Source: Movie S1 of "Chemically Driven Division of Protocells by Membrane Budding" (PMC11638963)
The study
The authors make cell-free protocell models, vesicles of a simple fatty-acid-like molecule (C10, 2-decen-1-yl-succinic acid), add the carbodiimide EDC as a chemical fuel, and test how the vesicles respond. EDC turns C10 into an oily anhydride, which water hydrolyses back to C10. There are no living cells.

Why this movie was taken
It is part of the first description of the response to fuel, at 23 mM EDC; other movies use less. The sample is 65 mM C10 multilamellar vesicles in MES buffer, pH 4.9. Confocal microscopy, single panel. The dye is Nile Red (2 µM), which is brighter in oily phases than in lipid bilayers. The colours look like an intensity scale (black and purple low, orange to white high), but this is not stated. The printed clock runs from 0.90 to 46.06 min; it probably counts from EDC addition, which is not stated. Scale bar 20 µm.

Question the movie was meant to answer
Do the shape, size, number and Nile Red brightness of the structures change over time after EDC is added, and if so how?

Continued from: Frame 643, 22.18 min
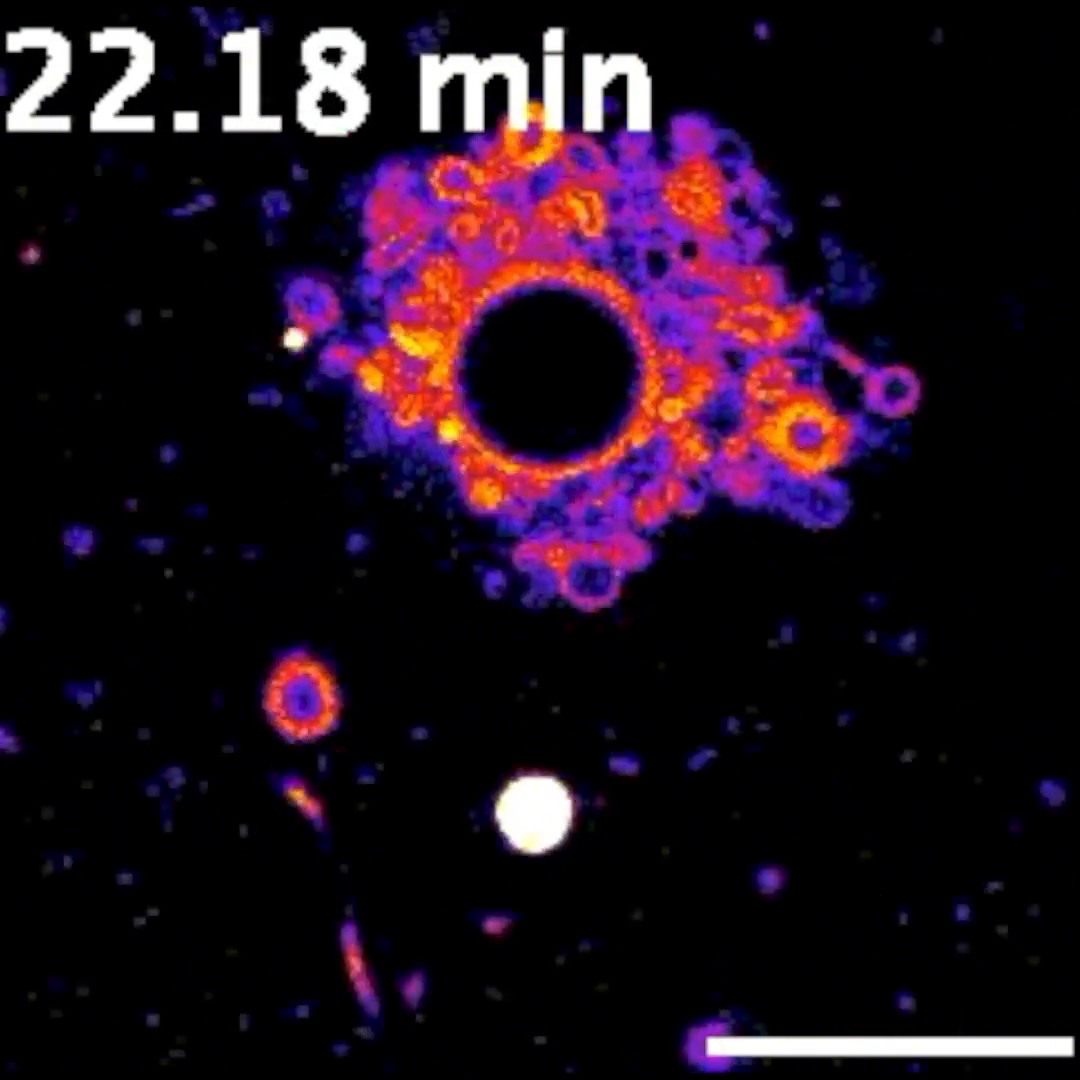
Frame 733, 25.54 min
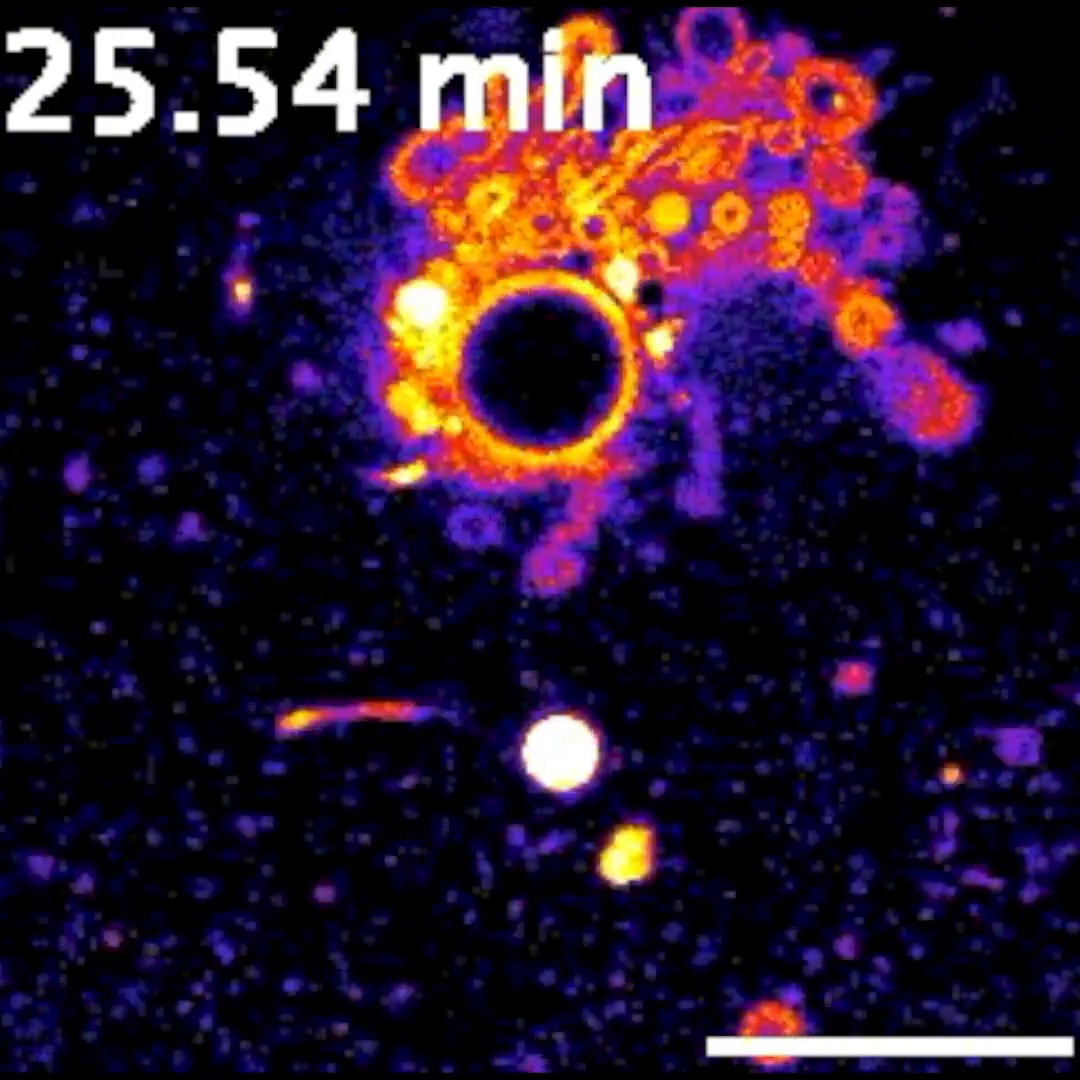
The C10 assembly is opening into a vesicle foam and then turning or shifting through the plane, with no clear sign of further fuelled conversion. Between 22.76 and 23.88 min, the right side of the collar resolves into small, dark-lumened compartments. At its edge, a thin-walled vesicle about 7 µm long enclosing a smaller one sharpens from a hazy patch, then persists until 25.00 min. Lamellae taking up water and separating could make such nested vesicles, but focus could simply reveal them.

From 24.42 min the lower right clears, leaving by 25.54 min an arc of vesicles around a faint haze. Defocused membrane explains that better than dissolution. The giant lumen narrows below 9 µm, mostly late, so an off-equator section is likelier than water loss. Brighter rims coincide with rising background speckle, so they do not establish renewed oil formation, though the saturated patches beside the rim could be dense lamellae or oil.

The free sphere remains about 4.3 µm wide and saturated, now for nearly 5 min, further weakening rapid hydrolysis.

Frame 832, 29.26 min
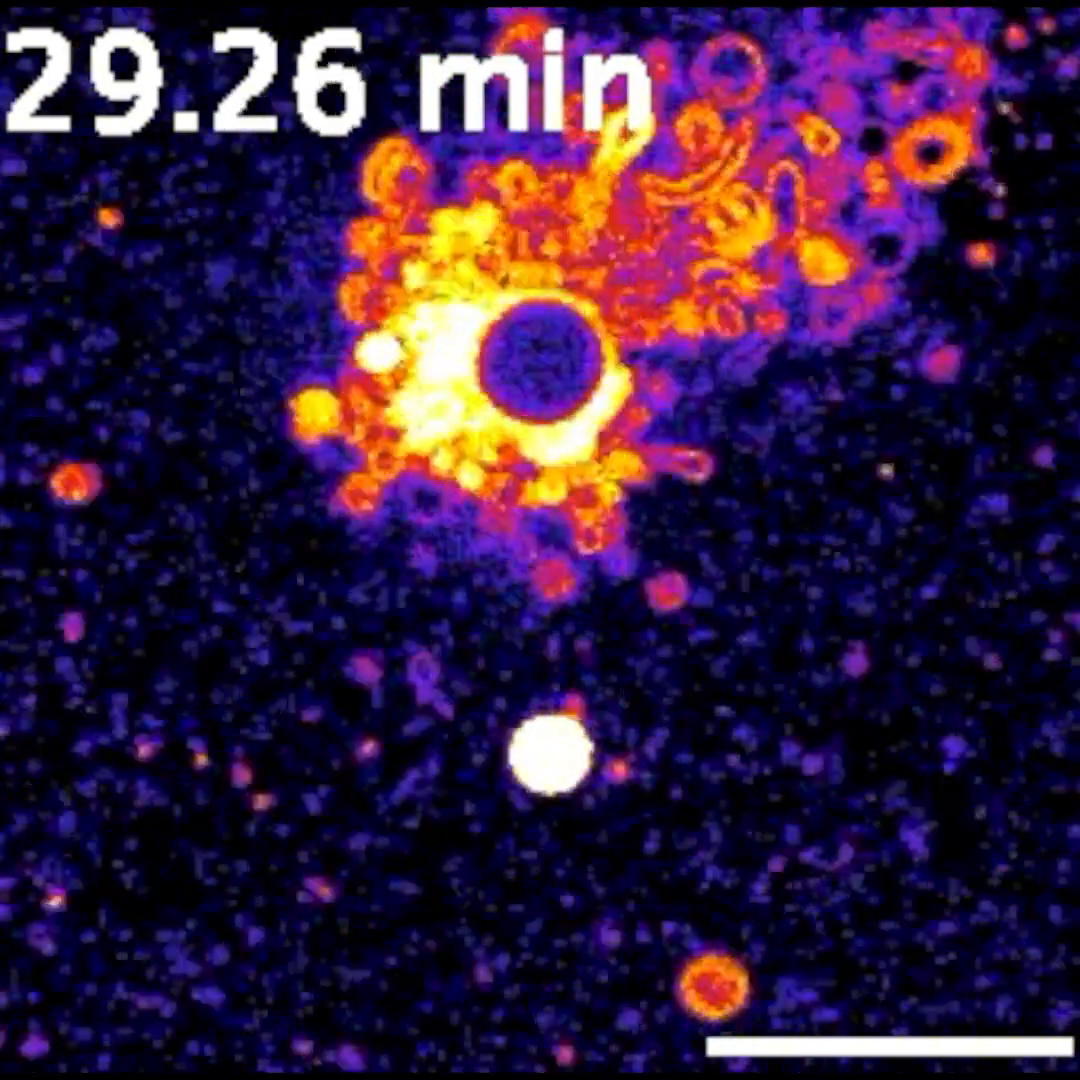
The C10 assembly is probably being sectioned further from its equator, which makes its central compartment look smaller and its coat denser. The dark lumen narrows steadily from about 8.4 to 6.5 µm, while a saturated Nile Red collar thickens on its left and lower sides and signal rises inside it, mostly after 27.46 min. In the paper's wider-field movie of the sample (Movie S2), the lumens of neighbouring clusters narrow over the same minutes, and the smaller ones are lost as the background brightens. A shared shift of the focal plane would do that; simultaneous contraction by osmotic water loss or inward packing of lamellae is also possible. The free sphere does not argue against a shift: it widens slightly, to about 4.6 µm, and a move of about 2 µm could bring it nearer its own equator as the lumen leaves its.

The lumen's rising signal suits out-of-focus light from the thicker coat, though dye-bearing material inside is possible. The collar's brightness could mean dense lamellae or retained oil. To the upper right, vesicles and lamellae fill in, and hollow hairpin tubes, clear by 28.58 min, are bent by 29.26 min, showing flexible membrane.

The free sphere gives no sign of net loss by hydrolysis.

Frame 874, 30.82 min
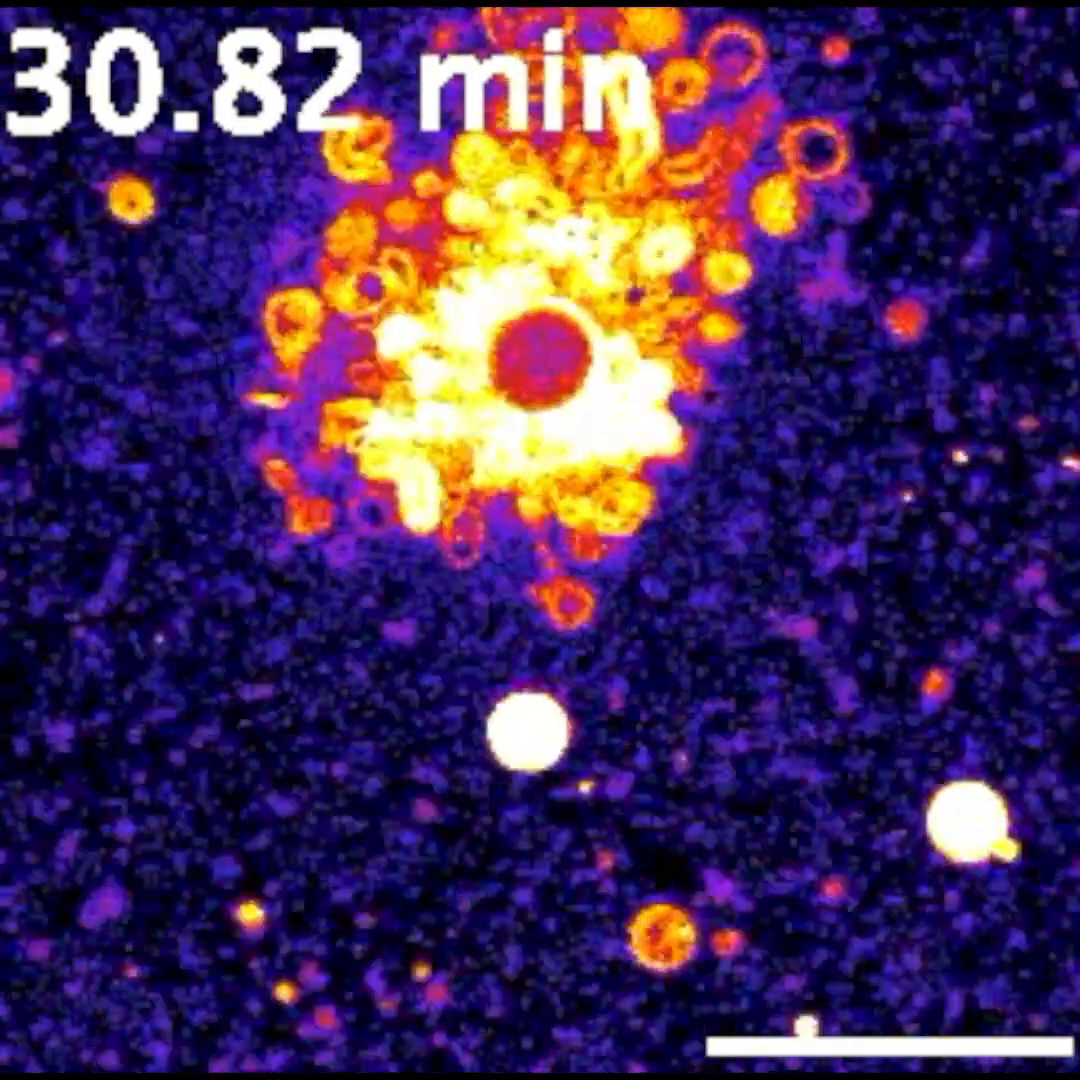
The C10 assembly continues to show a smaller lumen inside a brighter coat. The dark compartment narrows gradually from about 6.6 to 5.4 µm as saturated Nile Red closes round it on all sides. The coat also resolves into blunt, tightly packed rods and vesicles radiating outward, as expected of myelin-like lamellar stacks. If the lumen is spherical and really contracting, it would have lost nearly half its volume in about 1.5 min, requiring water expulsion or inward growth of membrane. A focal plane approaching the compartment's pole would look the same, and would also explain why the lumen brightens, mostly after 30.24 min, together with the background speckle and the free vesicle near the bottom. I favour the shift, because neighbouring clusters in the wider-field movie narrow in the same way, but some of the brightening may be instrumental.

The vesicle foam at upper right retreats toward the cluster, through rotation or drift. A second saturated sphere, about 4.5 µm wide, drifts in from the right by 30.60 min, carrying a small knob by 30.82 min, perhaps a bud or an adhering vesicle. The first sphere still shows no shrinkage.

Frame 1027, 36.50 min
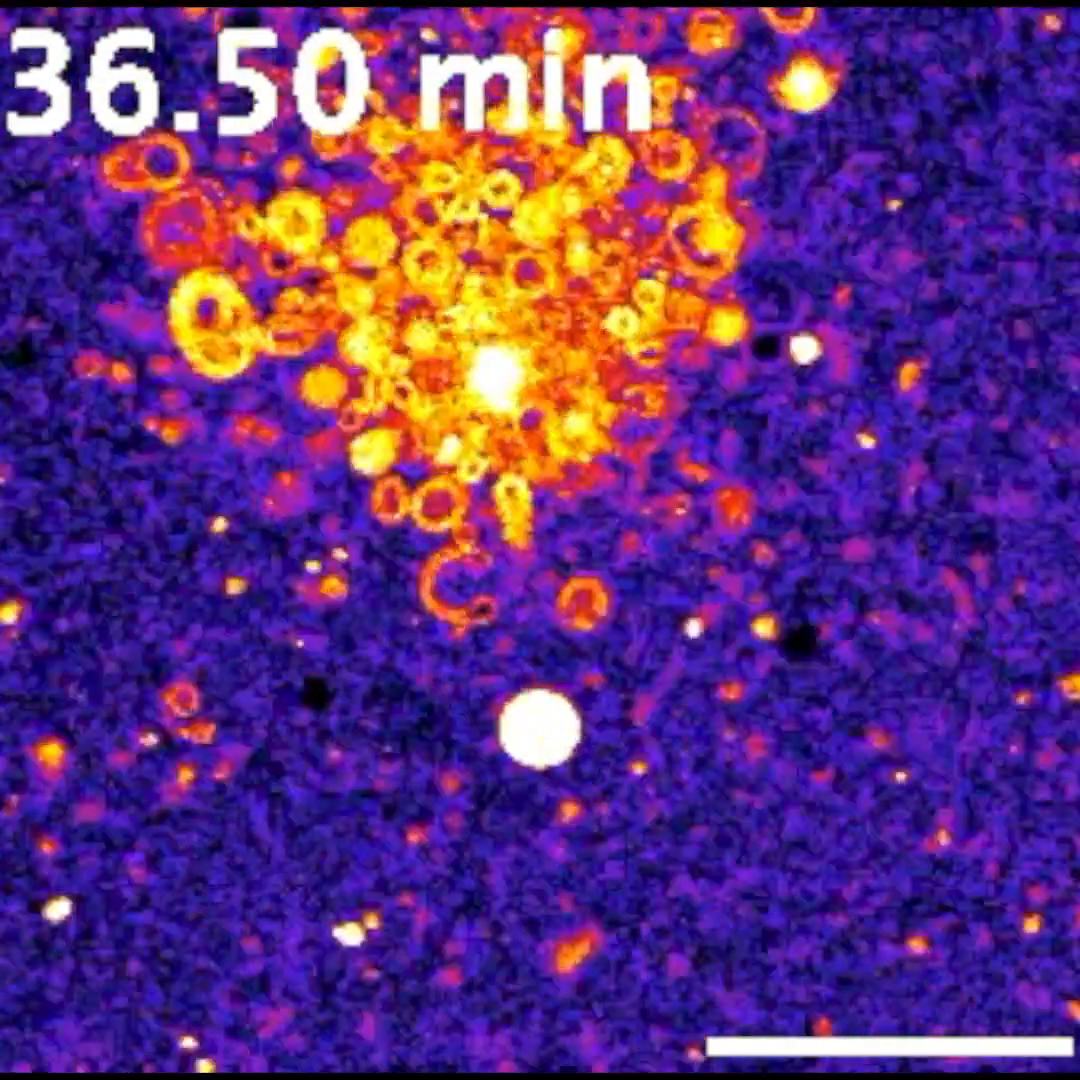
The C10 assembly changes, in this plane, from a dense coat around one giant compartment into a looser foam of small, hollow vesicles. The dark lumen fills from within between 31.04 and 31.58 min, saturated Nile Red occupies its place by about 32 min, and separate rings replace it by 33.74 min. Lumen, dense cap, then outer vesicles is the order expected if the plane passes the compartment's pole; a lumen that closed up among its lamellae would look similar. The cluster also spreads from about 25 to 35 µm, so lamellae probably hydrate and separate, or vesicles settle sideways. A saturated body about 3 µm wide persists at the lumen's former centre, either retained oil, dense lamellae or a cap seen face on.

A 3 µm vesicle drifts up to the free sphere, touches it by 32.48 min, shifts around its edge, and leaves intact after 34.62 min. A larger saturated body, about 5 µm wide, also passes against the sphere near 33.06 min and moves off without merging. Neither contact shows fusion, so these surfaces adhere only weakly. The sphere stays near 4.5 µm and saturated. The background brightens, but dark, dye-excluding spots appear within it, so some signal probably comes from dispersed or surface-settled C10 material rather than gain alone.

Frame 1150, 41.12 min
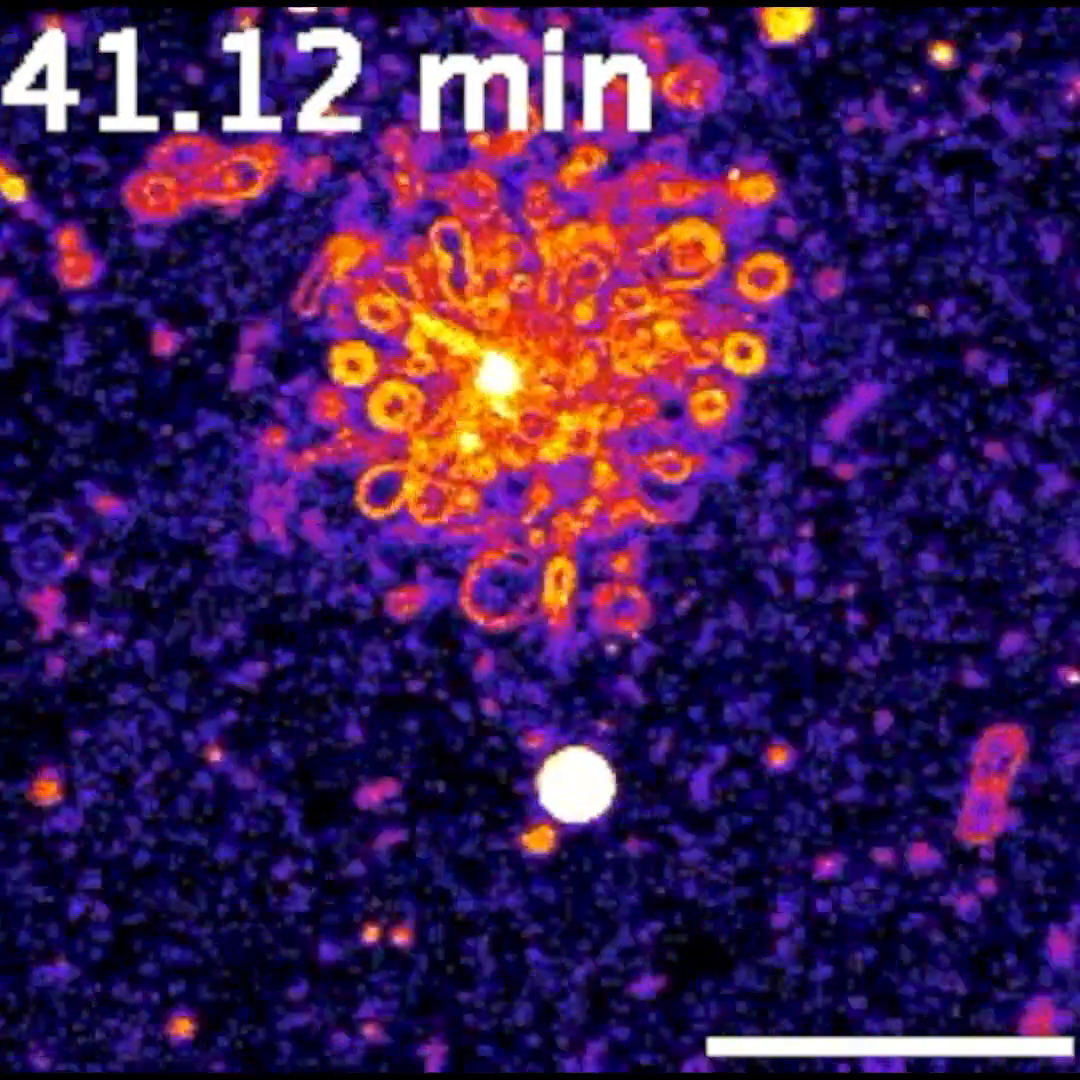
The C10 assembly is losing its outer vesicles from view and thinning into an open array of hollow membranes around one persistent, saturated body. It narrows from about 35 to 26 µm, mainly because peripheral vesicles leave: the thick-walled, multi-compartment one on the left hazes from 38.88 min and is gone by 40.32 min, more likely by drift or defocus than by dissolving.

A rod leading to the central body is distinct by 37.32 min, and by 41.12 min tubes and hairpins radiate around it. Hydrating lamellae growing from a dense C10 or anhydride reserve would give this pattern. The body's saturated width falls from about 3.1 to 2.3 µm, which could be depletion, but the free sphere narrows slightly over the same minutes and the membranes and background dim, mostly after 38.08 min. A focus shift, bleaching or lower gain could therefore account for all of it. A tube below lengthens to about 6 µm by 38.88 min, looks short, then is long again at 40.68 min, so it is tilting rather than growing and shrinking.

The free sphere drifts about 3.5 µm and remains above 4 µm, still without clear hydrolytic shrinkage.

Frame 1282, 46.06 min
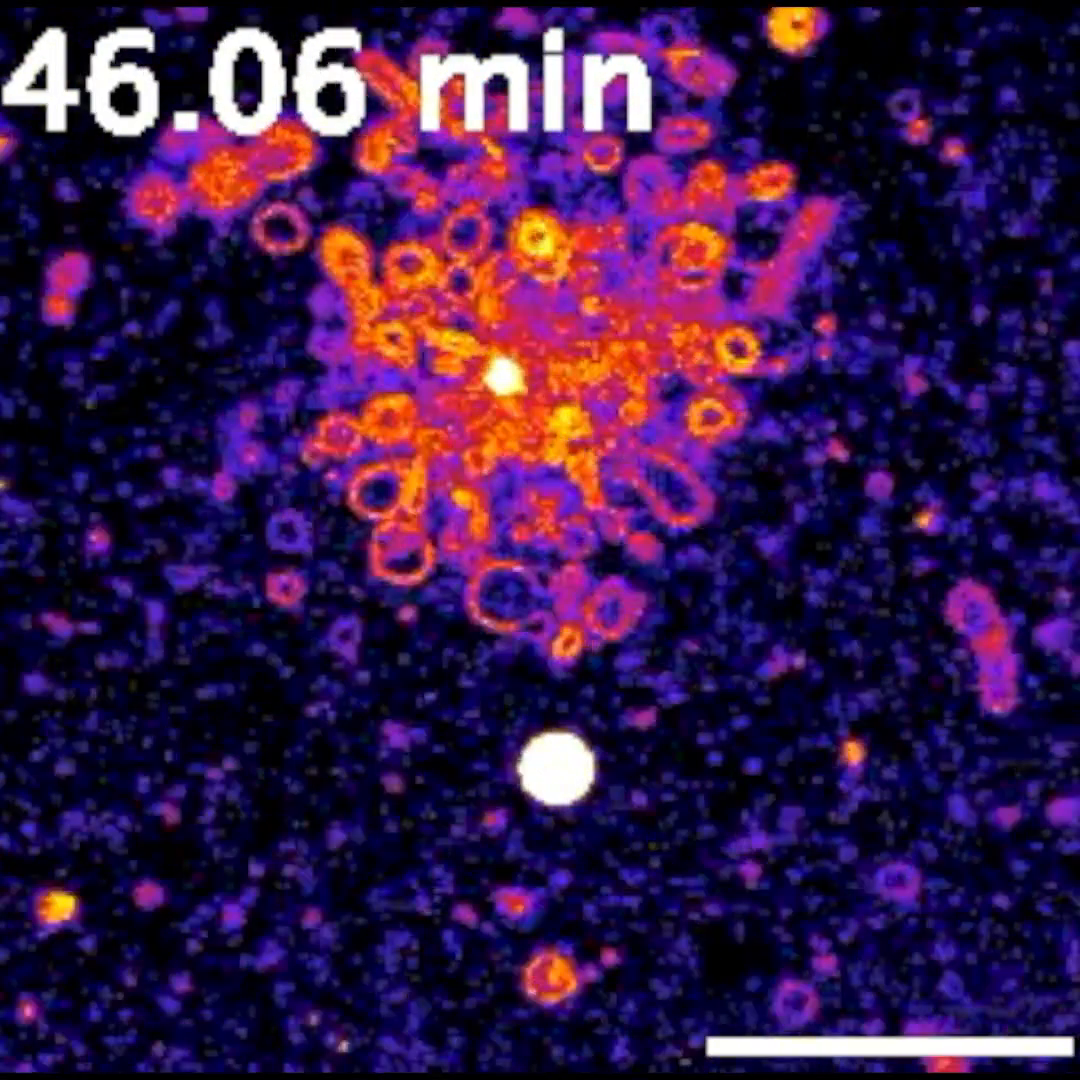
The C10 assembly changes little in bulk at the end, keeping an overall size of about 27–28 µm while hollow membranes turn and tumble around its dense centre. The rod beside the central saturated body dims and shortens slowly but can still be traced at 45.94 min. The body's saturated width slips from about 2.3 to 1.8 µm. Hydration of packed lamellae, or conversion of remaining anhydride, would explain this, but near 45.8 min a brief focus change makes the body and the free sphere look wider again while the surrounding membranes blur and the rod vanishes, and most of this reverses by 45.94 min. The slow narrowing therefore cannot be taken as loss of material.

At the rim, several narrow hairpins give way to wider rings. Swelling is plausible, yet the lower-left vesicle lengthens, then reads as rings again by 46.06 min, which suggests tubes turning end-on. Vesicles now fill the rim again, so the narrowing I described earlier was probably a focus change more than lasting loss.

A two-lobed free tube drifts and tumbles without dividing. The free sphere remains saturated and about 4 µm wide, so the movie ends with hollow membranes beside an unresolved dense body, not the initial fine dispersion.

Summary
C10 forms bilayers, and EDC converts it into an anhydride that behaves as oil until hydrolysis returns it to C10. From 0.90 to 1.34 min, dispersed small bodies accompanied dye-filled spheres, probably anhydride-rich droplets. The 13 µm sphere drifted into the field without measurable growth. It left saturation by about 3 min and dimmed until about 6.5 min, as expected if the fuel was running down; tubules came into view abruptly at 3.36 min, and by 7.08 min a dim core lay among vesicles and tubules. Lamellae then formed a collar by 11.10 min. A myelin-like tube, swinging in and out of the plane from 16.58 min, reached about 20 µm and folded up between 18.60 and 18.72 min. By 19.48 min the core read as a water-filled compartment about 10.5 µm wide. Its lumen narrowed to 5.4 µm by 30.82 min and was lost by 31.72 min, through a shift of the focal plane, contraction, or both. A foam of hollow vesicles remained to 46.06 min, beside a saturated sphere.

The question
Partly. Shape and brightness clearly change: a filled, saturated sphere gives way to a dim core, then a dark compartment with bright membranes (1.02–1.34, 7.08, 11.10 and 19.48 min). Size is much less certain. The droplet's apparent narrowing from about 13.5 to 11.7 µm by 3.26 min, the core's jump near 17 min and part or all of the later lumen loss coincide with changes of focal plane, seen as neighbouring structures changing together in the paper's wider-field movie of what appears to be the same sample (Movie S2). Small bodies become scarcer by 2.38 min, while vesicles around the core become numerous (29.26, 46.06 min), but drift and focus prevent a true count. The initial conversion to oil is not shown, because there is no pre-fuel frame or unfuelled control. Saturation and varying background also limit brightness comparisons. In Movie S2 several neighbouring droplets follow the same path to vesicle clusters, so this one is not a lone case.

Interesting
1. A water-filled-looking compartment about 10.5 µm wide occupies the place of the former droplet by 19.48 min, so the droplet may hydrate inside a membrane coat with little loss of volume, which could trap solutes. Confidence is moderate, and higher than from one cluster alone because neighbours in Movie S2 do the same. The lumen does not reappear after 31.72 min even when background and free sphere dim again, so real closure remains possible. Z-stacks with a water-soluble dye, plus Raman imaging of anhydride, would test this.

2. A free sphere stays saturated and about 4–4.6 µm wide from 20.82 to 46.06 min, although the larger droplet dimmed by 3.26 min. It touches a vesicle and another saturated body without fusing. It could be oil protected by a surface layer or a dense lamellar body. Its persistence is clear, but its identity is not. Raman or spectral Nile Red imaging without saturation, with polarised light to detect lamellae, would separate these.

3. A myelin-like tube about 20 µm long folds into a compact body within about 7 s of its last extended view. Adhesion or uneven hydration could drive this. Confidence is moderate for coiling, low for growth, because the tube also tilts in and out of the plane, and low for cause. Fast 3D imaging while varying pH, salt or osmolarity would test it.

